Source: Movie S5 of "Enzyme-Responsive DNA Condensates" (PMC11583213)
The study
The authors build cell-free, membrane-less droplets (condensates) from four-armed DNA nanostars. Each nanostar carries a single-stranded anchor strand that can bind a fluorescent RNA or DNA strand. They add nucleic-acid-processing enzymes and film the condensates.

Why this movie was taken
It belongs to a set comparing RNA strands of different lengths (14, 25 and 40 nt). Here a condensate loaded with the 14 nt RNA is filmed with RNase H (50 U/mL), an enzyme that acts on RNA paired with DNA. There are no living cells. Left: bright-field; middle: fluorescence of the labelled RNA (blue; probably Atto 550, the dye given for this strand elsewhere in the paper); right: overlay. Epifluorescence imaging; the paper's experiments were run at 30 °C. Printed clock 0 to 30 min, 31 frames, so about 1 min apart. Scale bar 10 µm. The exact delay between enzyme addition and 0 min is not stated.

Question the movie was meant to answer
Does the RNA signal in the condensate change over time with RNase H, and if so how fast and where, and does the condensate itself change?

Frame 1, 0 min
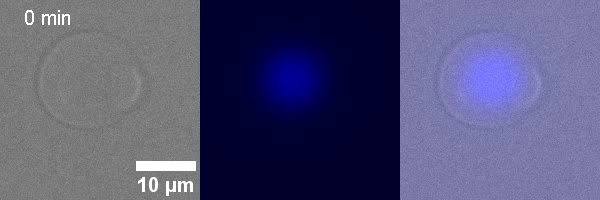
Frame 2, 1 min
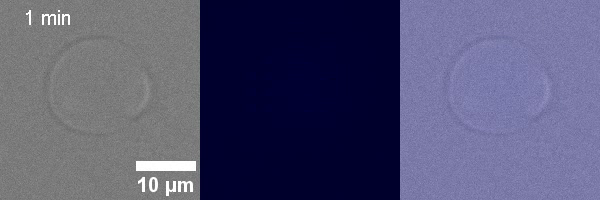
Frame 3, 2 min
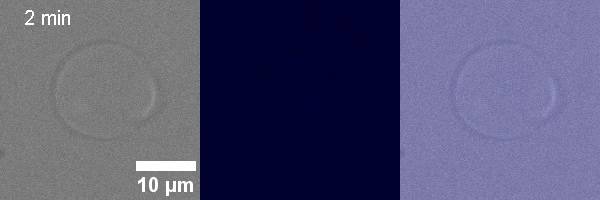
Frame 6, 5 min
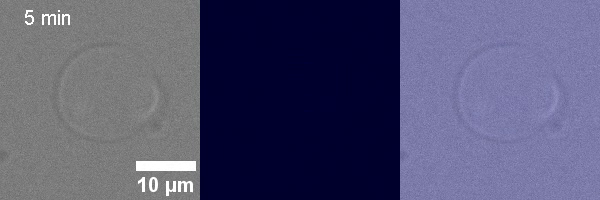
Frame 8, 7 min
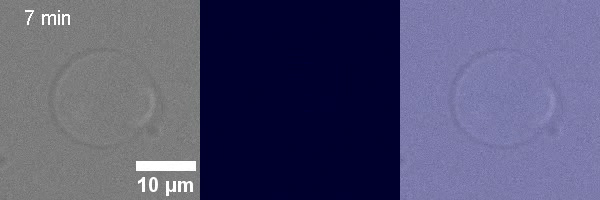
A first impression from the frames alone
At 0 min the labelled RNA is confined to a central core with a wide dark margin, suggesting an inward digestion front already under way. Seen: the RNA signal at 0 min falls to half its peak across about 9 µm in a droplet about 16.5 µm wide, and the core is round and roughly concentric with the whole body. Known: RNase H cuts RNA only in RNA–DNA hybrids, and the projection of a uniformly filled sphere would stay above half its peak across most of its width. Inference: the enzyme cuts hybrids faster than it moves inward, so it clears a shell first (shrinking core). Incomplete loading from outside would leave a dim centre instead. The front itself is not resolved because the next frame is nearly empty.

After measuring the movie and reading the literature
Enzyme clears RNA from the droplet's edge inward
In the first frame the labelled RNA survives mainly in the middle of the DNA droplet, most likely because the RNA-cutting enzyme had already cleared the outside, a shrinking-core pattern that the authors themselves draw and picture.

The same droplet before enzyme is not shown, the enzyme is not labelled and there are no optical sections, so the cause of the pattern cannot be proved from these movies.

The pattern itself is real. In the first frame the RNA core is 9.0 µm wide at half-maximum in a droplet of about 17 µm, a ratio of 0.53, in an unsaturated image. A uniform sphere in projection gives about 0.79-0.87 and the fully loaded 14 nt droplet 0.81-0.86 by the same method. By the next minute about 94% of the peak is gone, so this movie has one snapshot and no visible moving front. That fits the paper's half-time of 0.35 min for this strand.

All 3 of 3 RNase H movies at 50 U/mL begin with a central core, and it narrows in both where it can be followed: 0.67, 0.56, 0.50 for the 40 nt RNA and 0.54, 0.48 for the 25 nt RNA. The faintest following frames do not clearly narrow further. The no-enzyme droplet in Figure S4e stays filled and its population's signal is flat for 80 min. Removal from outside inward, already begun at the clock's zero, is therefore the best reading.

The mechanism is weaker. Enzyme entering slowly and cutting on arrival fits the two movies about twice as well as slow exit of cut RNA and much better than even dimming. But a third RNase H movie, at 25 U/mL with three RNAs present, went against a general slow-entry account: the 40 nt profile kept its width, then widened, as its peak fell from 107 to 40 and below. Slower removal and re-supply from solution may explain that, yet the fitted mobility, about 0.04 µm²/s, cannot be called a property of RNase H. A UDG droplet also dims evenly, as expected when removal is slow compared with entry. A rate-dependent switch is possible, but rests on one droplet per condition.

The central finding is not new. The authors describe a 'degradation wave', draw shrinking cores for 40, 25 and 14 nt RNA, and Figure S4e appears to show this very droplet at 0 min. An earlier paper modelled inward fronts of strand binding in DNA condensates. What remains new is small: the width measurements and the comparison between fast and slow removal. Matched droplets at several enzyme doses, with one RNA, labelled enzyme and confocal sections begun before enzyme addition, would settle it.

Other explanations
1. Uniformly filled sphere in projection or out of focus: predicts about 0.79-0.87, observed 0.53. Under 3%.
2. Incomplete or central-only loading: loading movie ends filled and 0 U/mL droplet is filled; same droplet before enzyme not shown. About 5%.
3. Melting-off, bleaching or dilution without enzyme: 0 U/mL curve flat for 80 min. Under 3%.
4. Uniform cutting with slow exit of labelled fragments: its late fixed shape has ratio about 0.54, so the main frame cannot exclude it. Against: 0.50 (40 nt) and 0.48 (25 nt) at usable brightness and about twofold worse fits in 2 of 2. The non-narrowing 25 U/mL movie is difficult for this too. About 20%.
5. Gradual arrival of enzyme by mixing in the well: not modelled; alone it gives no radial gradient, but it alters any fitted rate or mobility. Cannot be excluded as a contributor.
6. Display gamma: needs about 4; the loading and UDG domes are not narrowed, though displays may differ. Under 3%.

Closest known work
PMC11583213 (source, opened): nearest; reports, draws and pictures the same inward clearing, for this strand too. Left as new: only width/diameter numbers and the comparison between movies.
PMC9523701 (opened, passages): inward strand-binding and displacement fronts in DNA condensates with fitted diffusion models; fronts of binding, not digestion.
PMC10275875 (opened, passages): restriction enzymes penetrate DNA nanostar droplets and cut the scaffold, making vacuoles; here only the RNA guest is cut.
PMC11594918 (opened, passages): E. coli RNase H1 Kd for R-loops about 0.35-10 µM, so slowing by binding is plausible; solution study.
PMC13439265 (opened, passages): restriction-enzyme degradation of nanostar gels; no internal front in the passages returned.
PMC12373509 (abstract only): sharp linear transport fronts in DNA model condensates; not digestion.

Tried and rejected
Frame 2 of the main movie as a second time point: compression blocks. Fine off-centring: ring fit errs by about 1 µm and misfits once (loading frame 40). A general RNase H mobility: rejected after the 25 U/mL movie failed to narrow. An enzyme-specific contrast, RNase H front against UDG uniform: rejected for the same reason and because the free UDG fits do not separate models (rms 0.009-0.010). Last frames of the 40 nt and 25 nt movies as evidence of further narrowing: dropped. Fitting the main movie alone: not done, one usable frame.

